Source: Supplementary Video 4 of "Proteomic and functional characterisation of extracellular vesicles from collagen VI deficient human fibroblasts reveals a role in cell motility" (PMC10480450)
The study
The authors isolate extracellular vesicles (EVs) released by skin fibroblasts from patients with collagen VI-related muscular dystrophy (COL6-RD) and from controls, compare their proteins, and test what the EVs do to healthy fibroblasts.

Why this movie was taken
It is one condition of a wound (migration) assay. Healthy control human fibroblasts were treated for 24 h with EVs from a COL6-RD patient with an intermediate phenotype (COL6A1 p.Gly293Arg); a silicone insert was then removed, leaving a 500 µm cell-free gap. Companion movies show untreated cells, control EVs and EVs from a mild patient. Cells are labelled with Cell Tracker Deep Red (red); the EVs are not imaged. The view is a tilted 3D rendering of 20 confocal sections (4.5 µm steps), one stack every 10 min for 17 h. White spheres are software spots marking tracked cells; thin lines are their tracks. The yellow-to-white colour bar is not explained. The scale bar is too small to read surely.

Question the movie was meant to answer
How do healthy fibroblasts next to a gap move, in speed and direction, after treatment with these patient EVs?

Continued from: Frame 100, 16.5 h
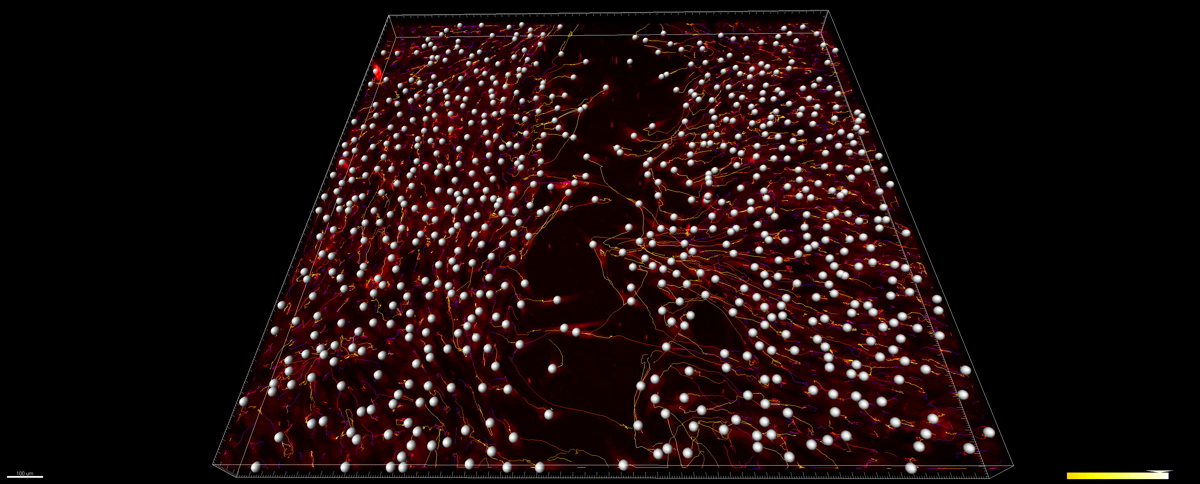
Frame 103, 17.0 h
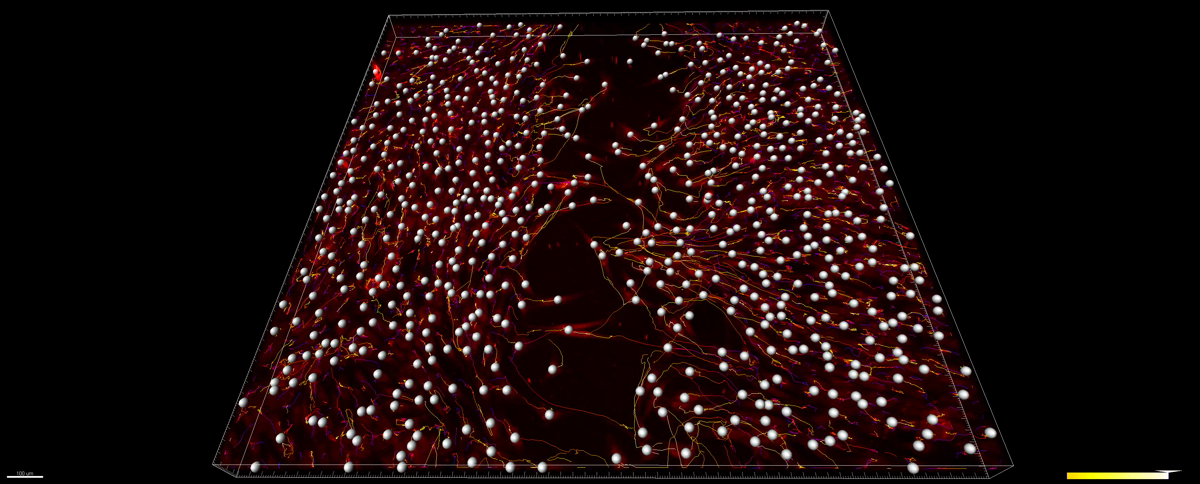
The fibroblasts end the recording with migration mostly paused where cells meet, and this last half hour brings no new bridge or change of leader. The central stream's tip holds its place, the second crossing is unchanged, and far-strip leaders shift too little to count as progress. In the first corridor, the two facing cells hold close together until their spots merge in the last frame. Since nothing passes or moves away, this is more likely overlap defeating detection than one cell taking over the other's place.

Where space remains, a few cells still move: the along-gap cell gains perhaps 20 µm, then nearly stops, and a cell at the near end of the strip edges into the gap by a similar amount. The contrast still fits local contact restraint rather than general exhaustion, though half an hour is short. The pocket remains unfilled, so these EV-treated fibroblasts have closed the gap only patchily by 17 h.

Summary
Healthy fibroblasts freed along one edge close a gap as individuals and loose streams, probably because they adhere weakly to one another and protrude where contact is absent. After little net movement until about 0.3 h, leaders left the obliquely aligned sheet by 0.8 h, and a central stream formed by 2.2 h. Apart from one cell sliding out along a body already in the gap, the parallel-aligned sheet held until edge cells divided at about 2.8 and 3.7 h; their daughters became its main leaders by 5.7 h, and a probable third division at about 6.0 h preceded a far-strip leader. Opposing cells met from about 7.2 h. Some then stalled, while others turned into free space, and leadership of the central stream changed hands. By 12.2 h several leaders were running along the gap, and others later followed similar routes. Contacts built temporary or lasting bridges, while leaders from both margins narrowed the far strip. At 17.0 h the gap was crossed in places, but openings remained. Contact inhibition of locomotion, in which colliding cells stop and repolarise (PMC4761371), explains much of this, although adhesion and matrix guidance could contribute.

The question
Partly. After this EV treatment, healthy fibroblasts still migrate into the gap, but unevenly. Taking the gap as 500 µm, tracked cells inside it move at a median of roughly 14 µm per hour, falling from about 21 before 7 h to 12 after 12 h; active leaders cover 20 to 60 µm per hour, with brief bursts near 90 to 100 and long pauses. Human dermal fibroblast fronts elsewhere averaged 27 µm per hour in a different wound device (PMC7529912). Cells deep in the strip move mainly across it until about 10 h, then as often along it until 14.3 h. The share of the strip lying more than about 60 µm from any tracked cell falls from roughly three-quarters to under a fifth, so closure is incomplete at 17.0 h. The tilted view and lost or merged spots make these values approximate.

In the companion movies, untreated and control-EV fields have similar hourly speeds inside the gap and are also only partly closed, while the mild-patient field is slower and emptier. With one field each, and many spots lost in the untreated and control-EV movies, this shows no clear effect of these patient EVs and cannot exclude one; replicates are needed.

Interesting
First, the sheet whose cells pointed obliquely toward the gap advanced hours before the parallel-aligned sheet, whose main leaders emerged from dividing edge cells (2.8 to 6.0 h). Mitotic rounding may free a cell from aligned neighbours and reset its polarity. I am confident of the asymmetry and of the first two divisions, less of their causal role, since few cells are involved; cell density near the two edges differed by only about a tenth. Blocking division, and grooved substrates at matched density, would test it.

Second, a pocket surrounded by the obliquely aligned sheet and its streams stayed open from about 5.7 to 17.0 h (compare 5.7 and 17.0 h). Bordering cells may align along its edge under tension, or the surface there may adhere poorly. The persistence is clear, the cause uncertain. Laser-cutting bordering cells and mapping matrix and traction would separate these.

Third, cells repeatedly used an along-gap route (12.2 to 17.0 h), suggesting deposited matrix guides followers, though a free border could too. My confidence is low. Imaging fibronectin and collagen VI live, or removing leaders, would test whether the trail alone guides cells.

